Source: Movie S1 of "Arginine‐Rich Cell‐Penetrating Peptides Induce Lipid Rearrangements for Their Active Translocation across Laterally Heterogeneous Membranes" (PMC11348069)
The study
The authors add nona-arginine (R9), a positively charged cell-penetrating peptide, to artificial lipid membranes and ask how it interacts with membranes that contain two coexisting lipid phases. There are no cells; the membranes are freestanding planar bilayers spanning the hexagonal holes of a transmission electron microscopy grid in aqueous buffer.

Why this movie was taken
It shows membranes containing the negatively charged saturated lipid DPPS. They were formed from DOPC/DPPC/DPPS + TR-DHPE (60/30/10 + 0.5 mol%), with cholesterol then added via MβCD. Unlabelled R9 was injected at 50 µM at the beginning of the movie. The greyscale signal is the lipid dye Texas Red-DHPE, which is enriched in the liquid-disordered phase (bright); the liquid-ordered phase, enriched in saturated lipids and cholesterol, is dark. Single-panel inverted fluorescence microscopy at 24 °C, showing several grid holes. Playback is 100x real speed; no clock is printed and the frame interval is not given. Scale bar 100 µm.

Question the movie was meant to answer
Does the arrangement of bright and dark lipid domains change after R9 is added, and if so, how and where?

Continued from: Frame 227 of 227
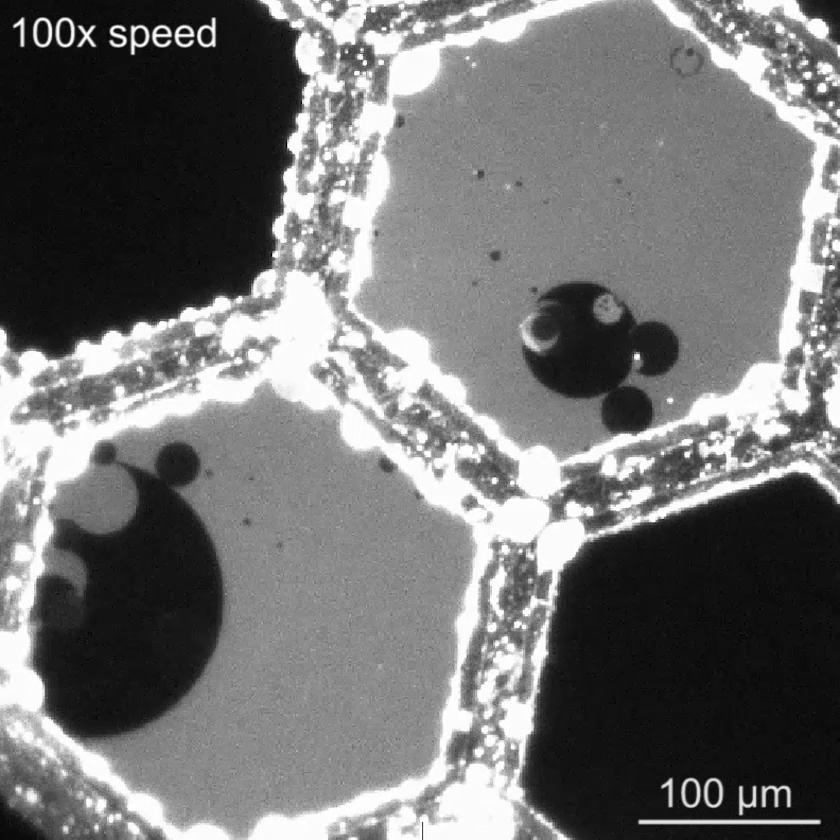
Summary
These bilayers separate into a DOPC-rich disordered phase, which takes up Texas Red-DHPE, and a dye-excluding ordered phase of saturated lipids and cholesterol. Line tension rounds and merges fluid domains, so each membrane begins with one very large ordered domain plus smaller rim domains (frame 1). Times are frame numbers because the frame interval is not given. From about frame 14, bumps roughen the upper large domain's edge, and by frame 29 many ordered domains a few µm across fill the disordered phase; they are most numerous near frame 33 and then become sparse. Nearly all the original domains shrink, at the rim as well as the large ones: the upper large domain falls from about 115 to 64 µm by frame 227. New domains beside it grow to about 30 µm, but regain only about a fifth of the lost area, so ordered lipid probably also enters the disordered phase or border. From about frame 104, dye-rich seams and pockets form at ordered-domain edges, and one rim domain is hollowed into a thin ring that breaks up at the end (frames 154–227). R9 binding to DPPS could drive this, but R9 is unlabelled, so its location is not seen.

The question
Yes, the arrangement changes. Small ordered domains appear across the disordered phase of both membranes (frames 14 to 33), while the original domains shrink and the large ones lose contact with the rim (frames 50 to 158). Later, the small domains thin out, a few new ones enlarge beside each large domain, and disordered regions open at the rim and in ordered domains (frames 104–227). The movie clearly shows what changes and where, but only partly whether R9 causes it. The delay after injection fits peptide arrival, yet the baseline is short, and there is no peptide-free control and no DPPS-free comparison here. Light damage or continuing cholesterol exchange could contribute.

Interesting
1. Fusion depends on which domains meet. The upper large domain and its new neighbours stay unfused in near contact to frame 227, yet domains that were already present at the start join the large ones, probably at frame 29 and clearly at frame 182. New domains may differ in lipid or bound R9; theory predicts that amphipathic peptides gather at ordered-domain edges and raise the fusion barrier (PMC8618981), though R9 is not a typical amphipathic peptide. The difference rests on few events. Labelled R9, and varied salt and DPPS content, would test it.

2. Ordered domains also take in dye-rich material through their edges. Two pockets match disordered brightness: one forms as a closing notch, the other where a drifting bright-and-dark pair touches a rim domain (frames 135–158). I am fairly confident that these are disordered lipid in the plane. The first ring's arc becomes about 1.6 times brighter than the disordered membrane, so it probably holds extra folded, budded or attached membrane. Confocal z-stacks would tell.

3. A third state appears. The enclosed island's crescent falls to about half the disordered brightness (frames 20–65), and round patches later sit only 10–15% above ordered brightness (frames 136–227). Half brightness could mean one leaflet has become ordered; the faint patches suggest an ordered phase of different composition. In other membranes R9 disperses clusters of a cholesterol probe (PMC6343925), so cholesterol rearrangement is one possibility. Leaflet-specific dyes and a labelled cholesterol would help.

